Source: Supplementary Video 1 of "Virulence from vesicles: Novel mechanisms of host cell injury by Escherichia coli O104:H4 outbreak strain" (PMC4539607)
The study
The authors isolate OMVs, small membrane-bounded particles shed by the bacteria, from outbreak strain LB226692, analyse their contents, and test how they interact with cultured human intestinal epithelial cells.

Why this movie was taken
To follow living HCT-8 cells (a human intestinal epithelial line) over two days by time-lapse digital holographic microscopy (DHM). Left column: control cells in culture medium. Right column: cells incubated with LB226692 OMVs (4.7 µg/ml protein, containing 580 ng/ml Shiga toxin 2a). Upper row: white light images, 30 min apart. Lower row: quantitative DHM phase contrast images of the same fields; brighter grey means larger phase contrast in radians, and green outlines are the computer segmentation of the cell-covered area. The grey scales differ: 0 to 10.8 rad (control), 0 to 12.8 rad (OMV). No fluorescent label is used. The printed clock runs from 0.0 h to 47.5 h. Scale bar 20 µm, valid for all panels.

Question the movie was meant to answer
How do the number, shape, position and phase contrast of the cells in each group change over time, with and without OMVs?

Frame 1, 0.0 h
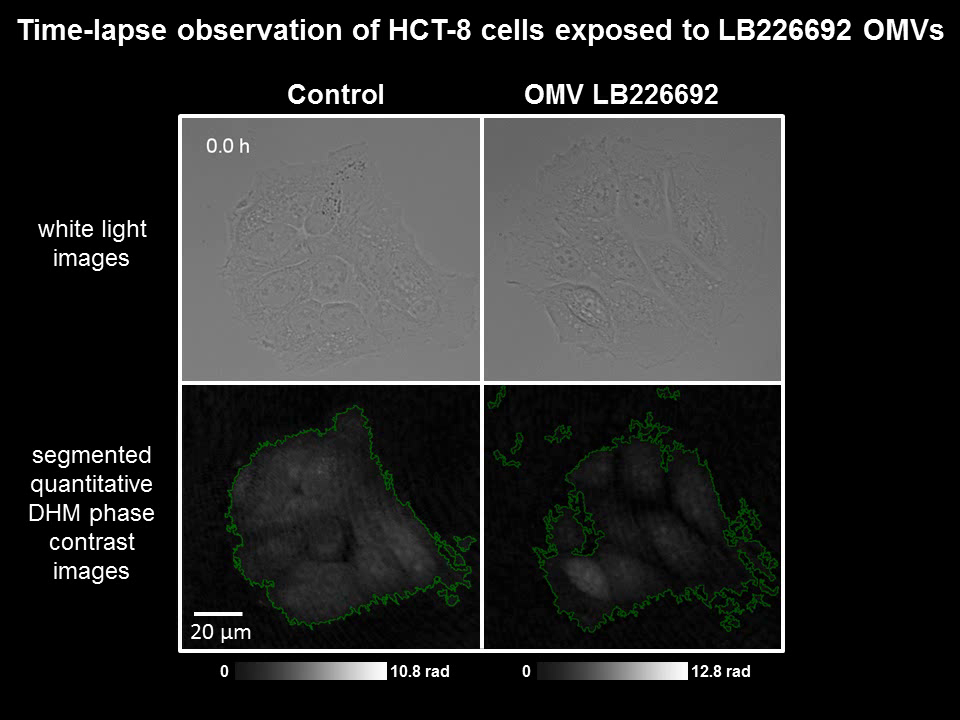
Each field holds a small island of HCT-8 cells, an intestinal epithelial line that grows as cohesive, substrate-attached colonies. The cells hold one another through junctions and spread on thin, actin-supported margins; when healthy, they should grow, divide and enlarge the island. The experiment asks whether OMVs disrupt this. OMVs can deliver bacterial cargo into host cells by endocytosis, and from other work, Stx2a that reaches the cytosol inactivates ribosomes by removing an adenine from 28S rRNA, which can trigger stress signalling and apoptosis (PMC8538568). The vesicles also carry other cargo, such as LPS, so any effect need not come from toxin alone.

At 0.0 h both groups look viable and well spread, but the islands are not matched. The OMV island has eight very flat cells with visible nuclei, close borders and broad thin edges, averaging about 0.9 rad where it is segmented. The control has about ten nuclei, more closely packed and thicker at about 1.5 rad; phase contrast rises with cell thickness and with refractive index (largely protein concentration). One control cell already carries a string of dark granules, and one cell at the edge of the OMV island is thicker or denser than its neighbours, too early to credit to the vesicles. The ragged outlines there partly reflect background and very thin margins, so they are not evidence of retraction. OMVs themselves are too small to see.

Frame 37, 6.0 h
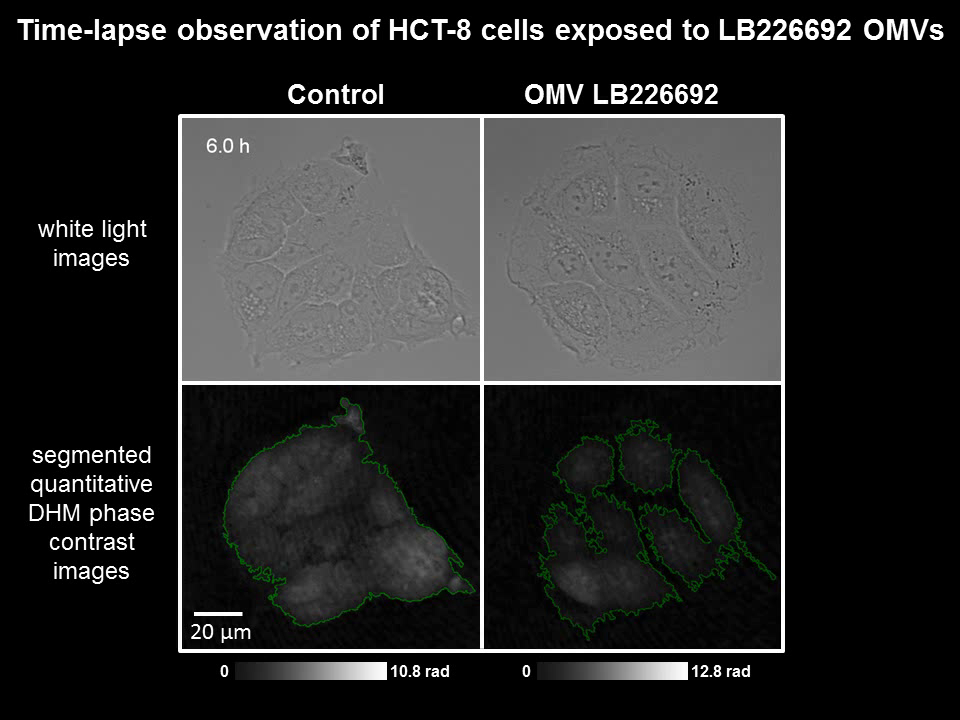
The control cells are dividing in a burst, while the OMV-treated cells stay flat and show no division. Two neighbouring control cells round into thick bodies by 1.0 h; one is a pair by 1.5 h, the other probably divides next, and all have flattened by 2.5 h. Three more contract and probably divide: one leaves two bodies on either side of a cleft at 1.5 h, a flank cell compact at 1.5 h is replaced by two nuclei at 2.5 h, and another contracts at 2.5 h, forms two bodies at 3.0 h and spreads by 4.0 h. Visible nuclei rise from about ten to about fifteen. Rounding reflects loosened adhesion and cortical actomyosin tension, which make room for the spindle; it thickens the cell and raises phase contrast without implying injury. Part of the granular control cell has contracted into a compact tag.

The OMV island keeps its cells, borders and broad thin margins, so its split outlines mark thin cytoplasm below threshold rather than broken contacts. Its initially dense cell has become less so. From about 5 h dark granules collect at the tips of the outer-edge cell, the first internal change in this group. Stx2a could be slowing growth by limiting protein synthesis, but six hours without division in so few cells could be chance.

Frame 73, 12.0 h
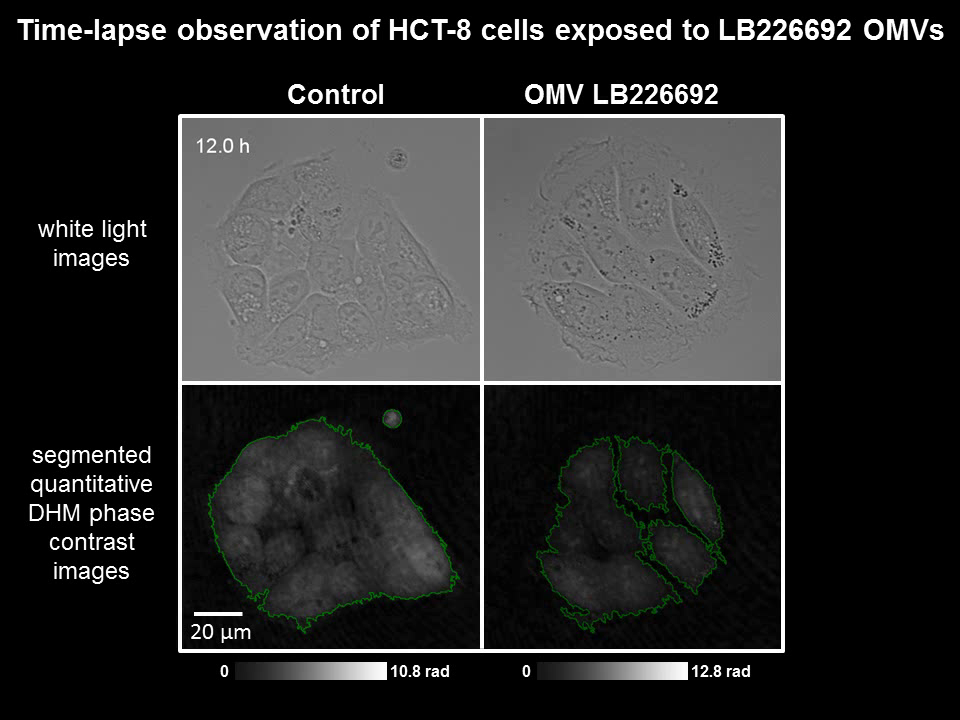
The OMV-treated cells remain alive and attached but static: eight flattened cells persist, with no visible rounding or division through 12 h. Longer non-division strengthens the case for slowed growth, perhaps through ribosome inactivation by Stx2a, but a small sample or a difference in cell-cycle timing could still explain it. Dark granules now pack the tips of several cells, especially the outer-edge cell, which has narrowed into a spindle. These may be lysosomes, endosomes or lipid droplets being repositioned. They cannot be identified as ingested OMVs, since control cells have granule clusters too. Phase contrast stays low, so there is no general shrinkage or condensation.

The control cells pack more tightly, with clearer borders and several more compact, optically thicker cells, though no clear new division is visible. The granular tag separates by 6.5 h, briefly touches the island again, then remains apart from 10 h as a body roughly 8 µm wide, probably a shed fragment or part of a dying cell. A second granular fragment stays inside the island and rounds up at 7.0 h; by 9 h dark bodies lie in or between the cells beside it, possibly taken up by them. Isolated loss therefore also occurs without OMVs.

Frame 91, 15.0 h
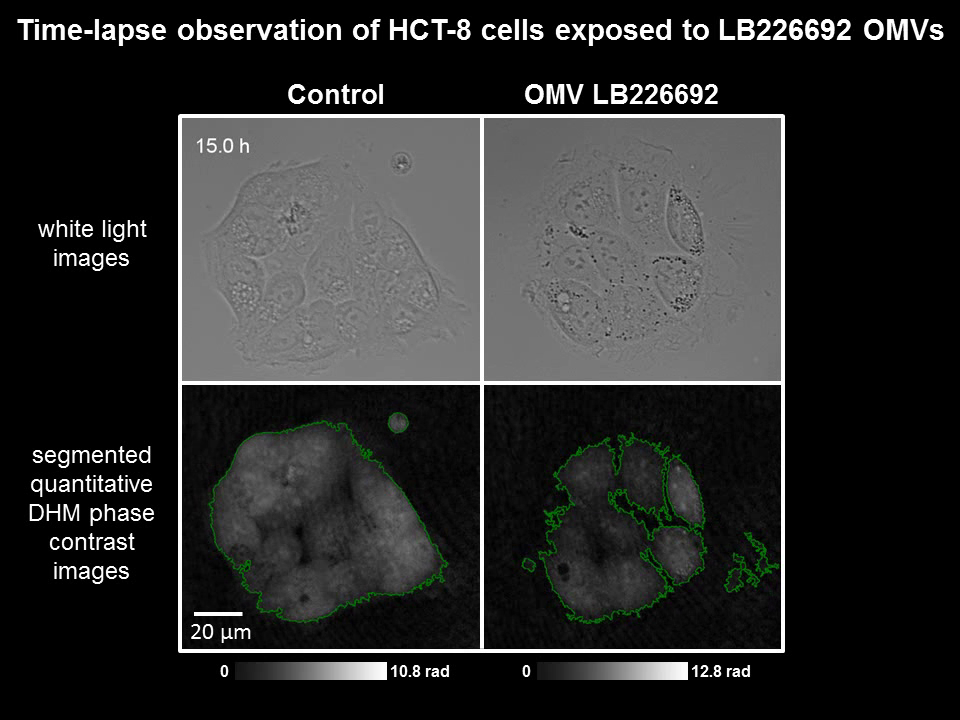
Two neighbouring cells at the outer edge of the OMV island are contracting, the first clear shape change in this group. The spindle cell shortens from roughly 42 to 32 µm, and the cell beside it pulls in its tip, becoming a compact oval mainly between 13 and 14 h. Their phase contrast rises as they shrink in outline, so they are probably thickening, perhaps with some water loss. Actomyosin contraction with weakened adhesion would explain this. It could be early stress from toxin or other OMV cargo, but pre-mitotic rounding is not excluded; neither cell becomes spherical or divides by 15 h. The granules once packed at their tips now line much of the cell edge, probably redistributed as the tips withdrew.

A vacuole in another treated cell enlarges to about 5 µm and lowers phase contrast locally, suggesting watery contents. Smaller low-phase spots in control cells make it nonspecific. The control island stays cohesive and gains phase contrast broadly, consistent with thickening and compaction, without a clear division.

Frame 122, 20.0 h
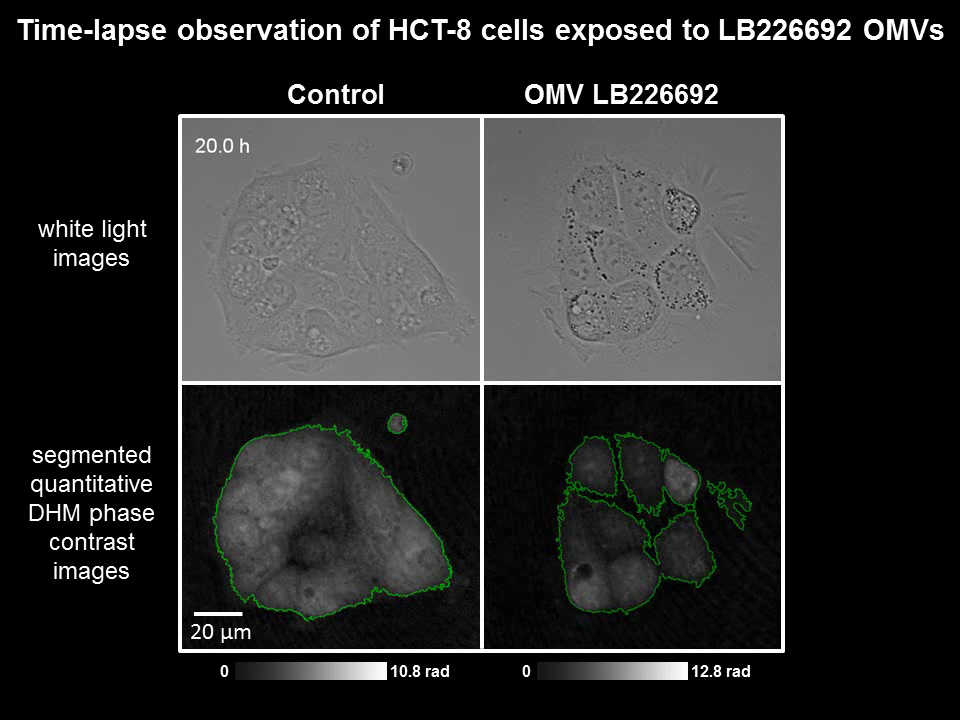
Retraction now spreads through the OMV-treated island, one cell at a time and not always permanently. The former spindle cell keeps contracting, from roughly 28 to 20 µm long, into a dense, granule-packed oval. Long thin strands fan out beyond it, probably retraction fibres: membrane still held at old adhesion sites while the cell body pulls away. The vacuolated cell is compact by 17 h, and broad thin margins shrink around much of the island, though most neighbours still touch. This fits actomyosin tension outpulling weakened substrate adhesion, which in other work rounds non-dividing cells and leaves such fibres (PMC10165398). OMV toxin stress is plausible, but the pathway is unseen.

The other cell that contracted by 15 h flattens again by 17.5 h and loses phase contrast, without dividing. Its earlier rounding was therefore reversible, neither commitment to death nor mitosis. No treated cell visibly divides.

A central control cell, in contrast, divides. It rounds at 15.5 h, and at 16.0 h two high-phase bars lie about 10 µm apart in its opposite halves, probably the separating chromosome sets; by 16.5 h a new straight border parts two flattened cells in its place. The island stays cohesive, with an edge bulge at 18.0 and 19.0 h that smooths by 20 h. The 18.5 h picture repeats 17.5 h in both groups, so it does not show the bulge withdrawing in between.

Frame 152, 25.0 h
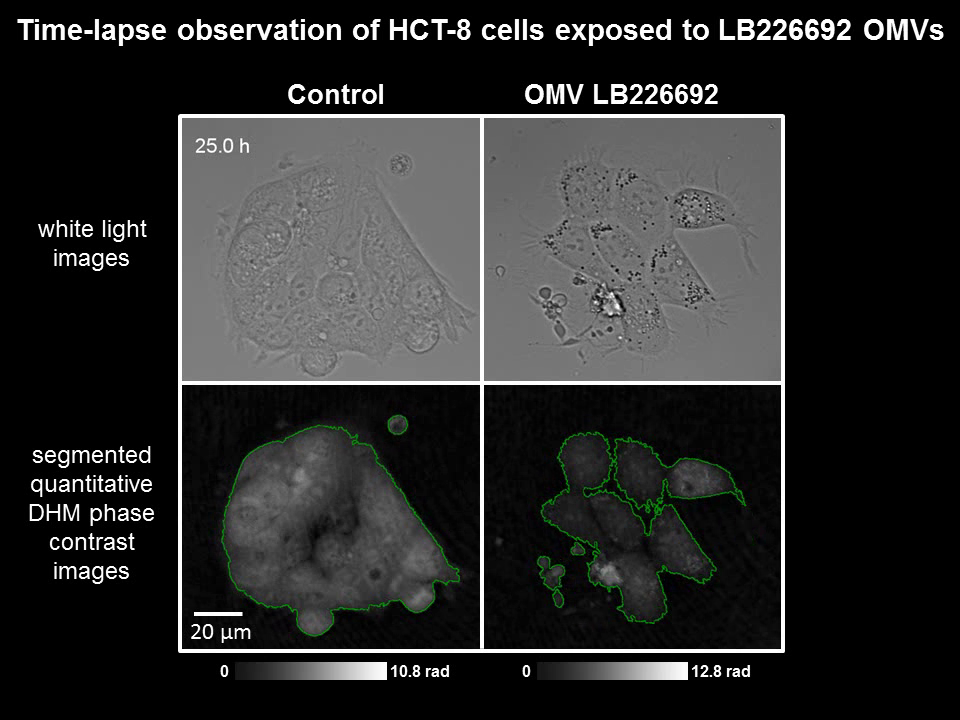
One OMV-treated cell dies, probably by apoptosis, while its neighbours survive. The vacuolated edge cell is already compact; by 21.5 h it has shrunk further, pulling away from short, spiky attachments, and by 22.0 h it has broken into a refractile clump trailing rounded fragments. Shrinkage followed by budding fits caspase-driven actomyosin contraction and cytoskeletal breakdown. Lytic death, such as LPS-triggered pyroptosis, would more likely swell the cell and dilute its contents, whereas the clump keeps high phase contrast. Stx2a is a plausible trigger but is not shown. The debris stays beside the adjoining cell, with no clear engulfment.

The former spindle cell reverses: a thin sheet spreads along its old strands from about 22 h, and by 24–25 h the body elongates and loses phase contrast, so its long contraction was not terminal. Seven treated cells remain attached, with no visible division.

The control island stays intact. A round edge bulge at 20.5 h is gone by 21.0 h; another appears at 24.0 h, briefly two-lobed, and a second by 25 h, possibly pre-mitotic, though no division is resolved. A dark compact body about 6 µm across, wedged between control cells, is last seen at 22.5 h, and by 24 h a dark granule cluster lies inside a nearby cell, so a neighbour may have engulfed it.

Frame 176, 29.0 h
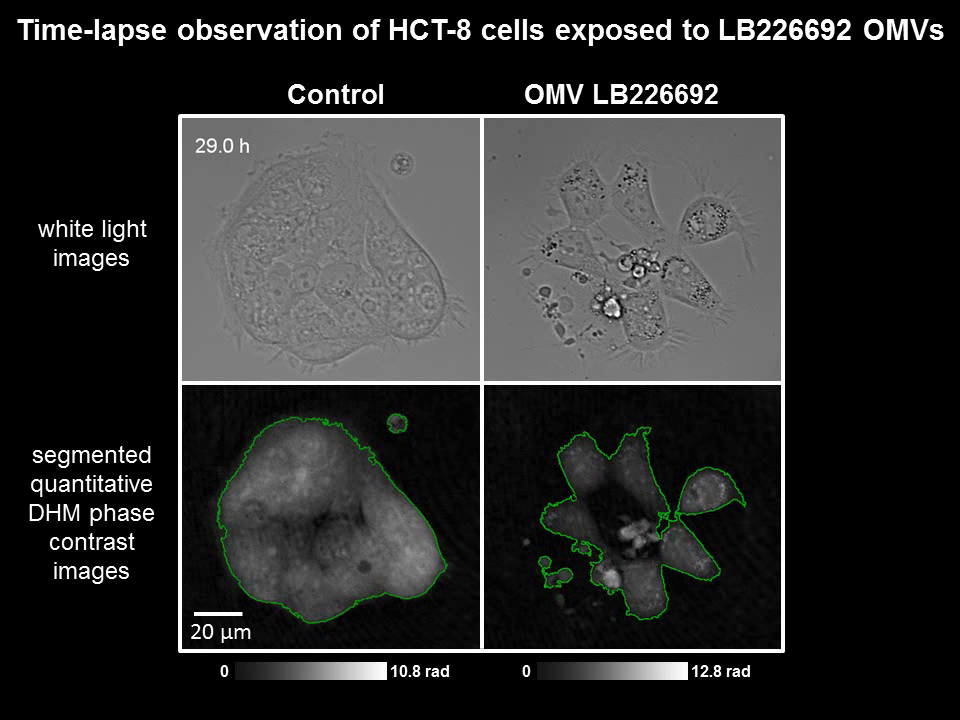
A second OMV-treated cell now dies, again probably by apoptosis, and this time it is the central cell. It compacts from about 26 h into a dense oval with granules along its rim and higher phase contrast by 28 h. Between 28 and 29 h it collapses into a cluster of refractile blebs. This slow contraction followed by rapid fragmentation repeats the first death, strengthening the case for caspase-driven actomyosin contraction, though the OMV component responsible remains unknown.

Six treated cells remain, narrowed and arranged around a gap they have not closed. Their taper toward the centre may reflect junctions that held while the dying cell and its neighbours contracted. The segmentation spans this gap, so its outlined area overstates cell cover. The former spindle cell rounds up again, so its re-extension was only temporary. The first corpse persists without clear engulfment.

The control cells reabsorb both edge bulges by 27 h and stay cohesive; one flank then thickens into a smooth lobe, with no division resolved.

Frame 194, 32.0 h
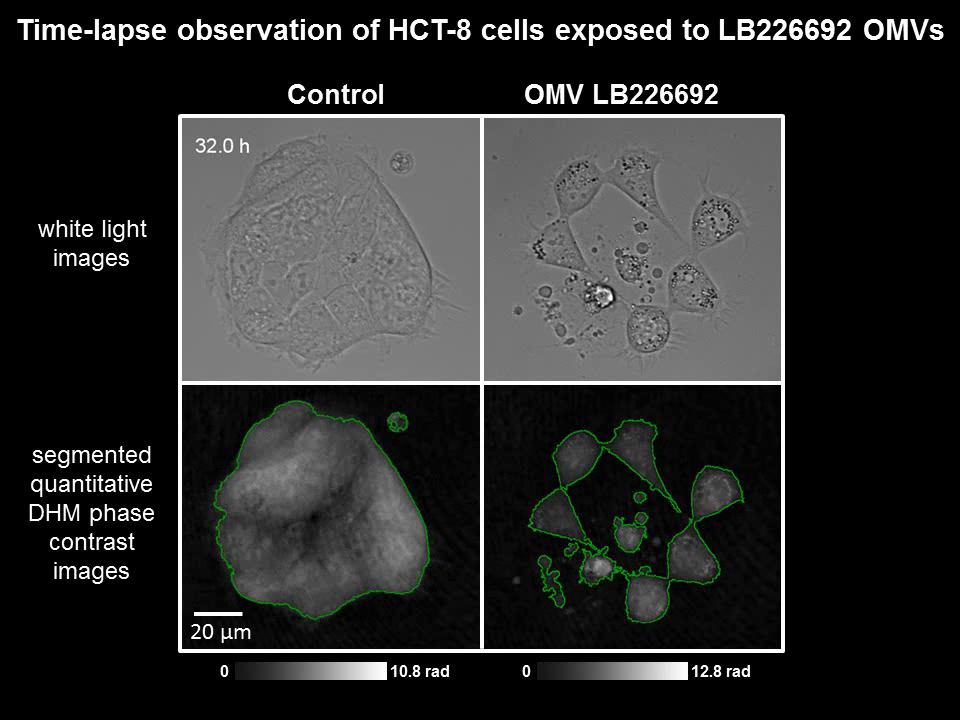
The six surviving OMV-treated cells pull further apart into a ring but do not close the space left by the dead central cell. The cell beside the first corpse rounds up abruptly between 30.0 and 30.5 h into a granular oval about 19 µm across. It leaves retraction fibres on the substrate, so contractility probably exceeds its weakened adhesion again. It neither fragments nor divides by 32 h, and earlier reversals mean this need not be terminal. Thin strands still link several neighbours, probably residual junctions stretched by contraction. The segmentation now excludes the gap, so part of the apparent loss of cover is delayed detection.

The central corpse condenses from refractile blebs into a granular remnant with scattered round bodies, and no neighbour clearly engulfs it.

The control cells stay joined while reshaping quickly: the flank lobe draws in, edge bulges appear at 31.0 h and are gone by 32 h, and a thick ridge forms across the island. This suggests active rearrangement and crowding; no division is resolved.

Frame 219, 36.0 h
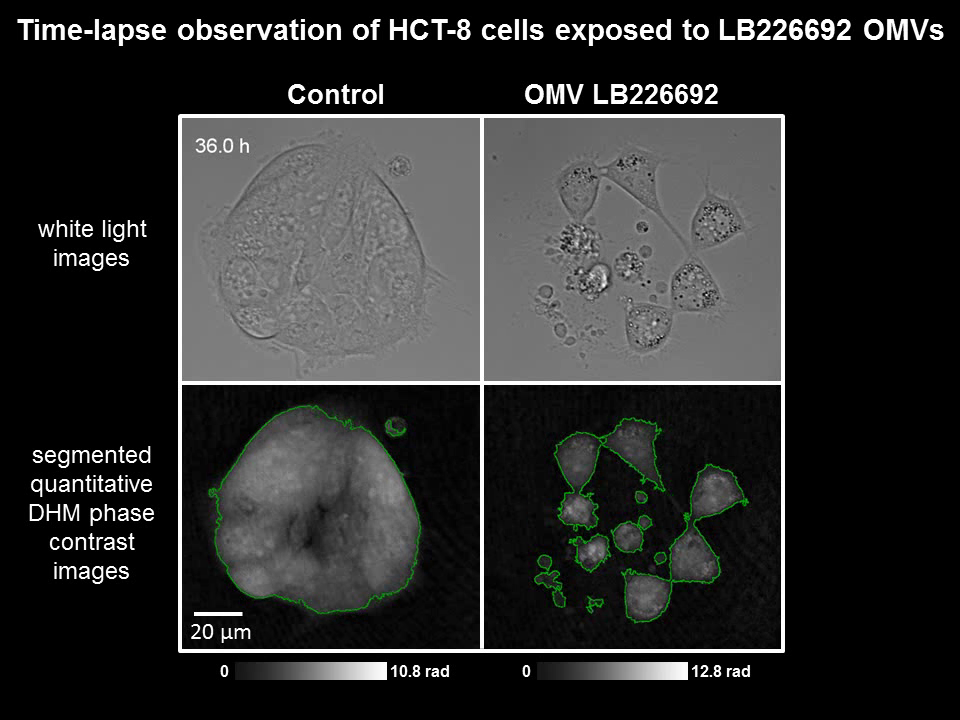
A third OMV-treated cell dies, again probably by apoptosis, leaving five. The cell on the flank next to the corpses is still a spread triangle at 35.0 h, draws into a smaller, denser body by 35.5 h, and by 36.0 h is a tight cluster of granular blebs with still higher phase contrast. Contraction precedes fragmentation here by no more than an hour, against hours in the first two deaths, so the warning it gives is variable. Its closeness to earlier corpses may be chance or shared local stress; either way, deaths remain staggered, as expected if toxin uptake or stress tolerance varies between cells. The cell that rounded at 30.5 h survives and regains angular, attached corners, so that contraction was also reversible. The corpses remain, without clear engulfment.

The control cells push out a smooth sphere about 20 µm wide at 32.5–33.0 h. By 33.5 h it has collapsed to a small refractile remnant, and by 34.5 h it is gone without leaving a corpse. A large bleb drawn back or a rounded cell re-spreading fits best, though some material may have been lost; no daughters are resolved. A smaller bulge on the opposite flank at 33.0 h is gone by 33.5 h. The island then becomes more evenly rounded with a thick periphery, probably through shared actomyosin tension across intact junctions.

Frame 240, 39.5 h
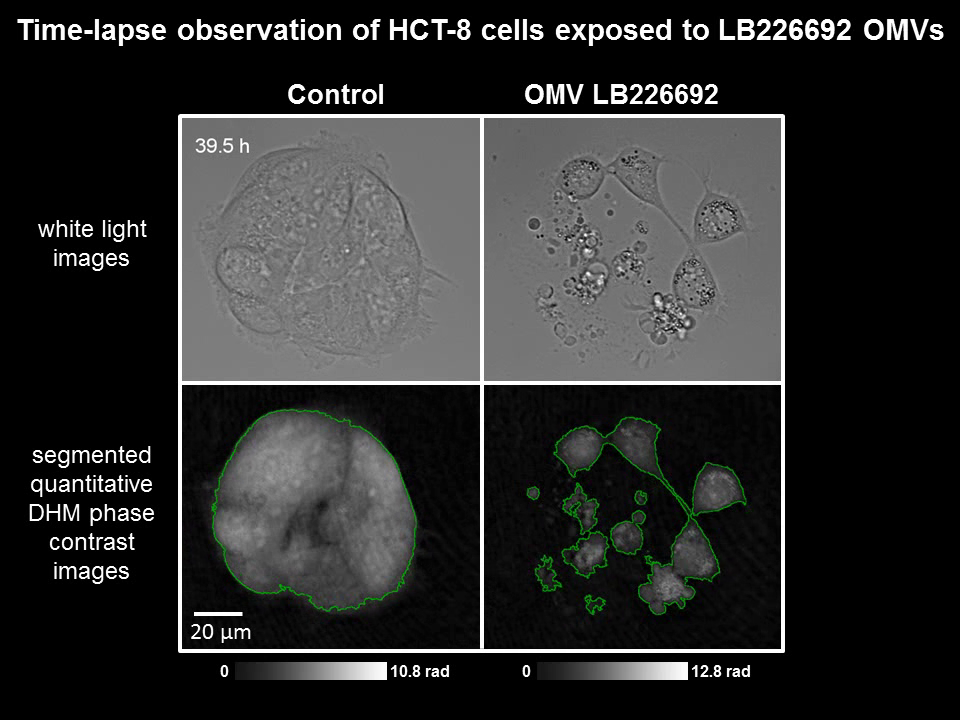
A fourth OMV-treated cell dies, again probably by apoptosis, leaving four attached. It is the cell that rounded at 30.5 h and re-spread, so that recovery postponed death rather than preventing it. It loses its angular corners by 36.5 h, stays a rounded, granular body through 38.0 h, then by 38.5 h is a refractile cluster of large blebs with higher peak phase contrast and trailing retraction fibres. Stx2a remains a plausible but unproven trigger.

The third corpse breaks into scattered granules and loses compact phase signal, probably as its membranes fail without clearance by neighbours. The cell that tapered toward it rounds up as that contact is lost, though it stays tethered to its other neighbour. A long strand still joins two survivors.

The control island stays cohesive and its thin centre partly fills, probably through thickening and crowding. One granular control cell at the flank is rounded and thick from about 38.5 h, so rounding alone is not specific to OMVs; no division is resolved. The island's shed body drifts freely around it and is gone by 39.5 h.

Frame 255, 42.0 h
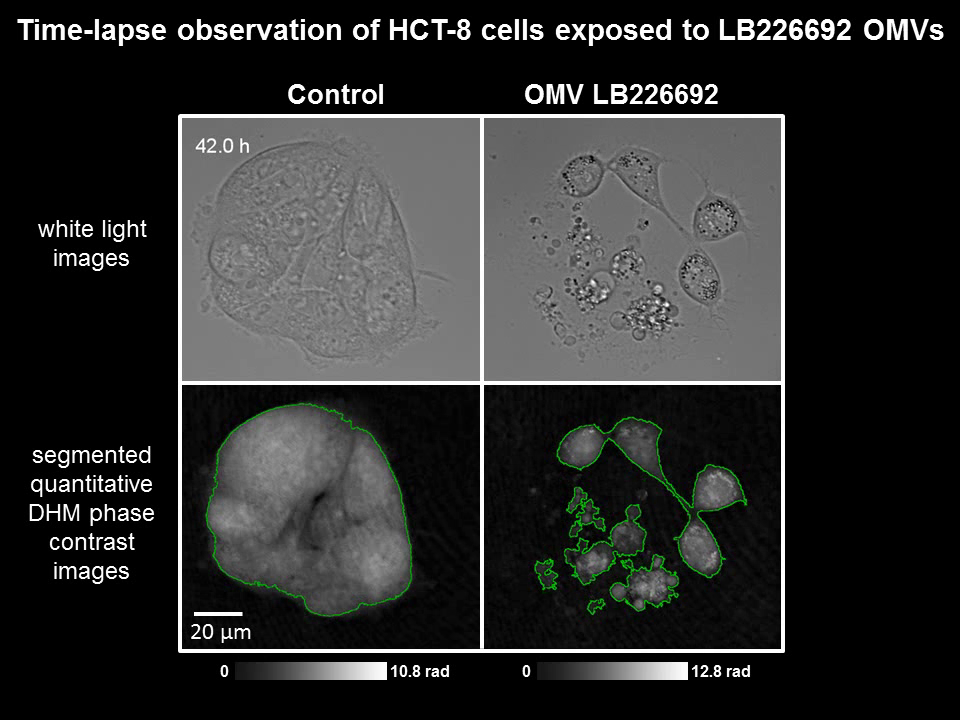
No further OMV-treated cell dies in this interval, but the survivor beside the fourth corpse contracts. It loses its triangular outline as the corpse separates from it by 40.0 h, becoming a smooth, granule-rich oval roughly a tenth smaller in outline. Its phase contrast gives no clear sign of condensation, because the other survivors brighten together with it by 42.0 h. Lost contact, weakened adhesion or continuing OMV stress could each contribute, and earlier reversals mean this does not yet mark death. Its link to the long strand is now doubtful, because the segmentation may simply be bridging a narrow gap. The other three survivors stay attached, and none visibly divides.

The fourth corpse keeps remodelling. A pale bleb swells at its side around 40.5–41.0 h and later shrinks, while the main mass becomes a coarse granular cluster. The bleb's low contrast suggests watery contents, consistent with failing membrane control after apoptosis (secondary necrosis). No neighbour clearly engulfs the debris.

The control island stays cohesive but becomes more angular: one corner thickens as its thin centre deepens again. Cells are probably shifting and redistributing tension across intact junctions; no division is resolved.

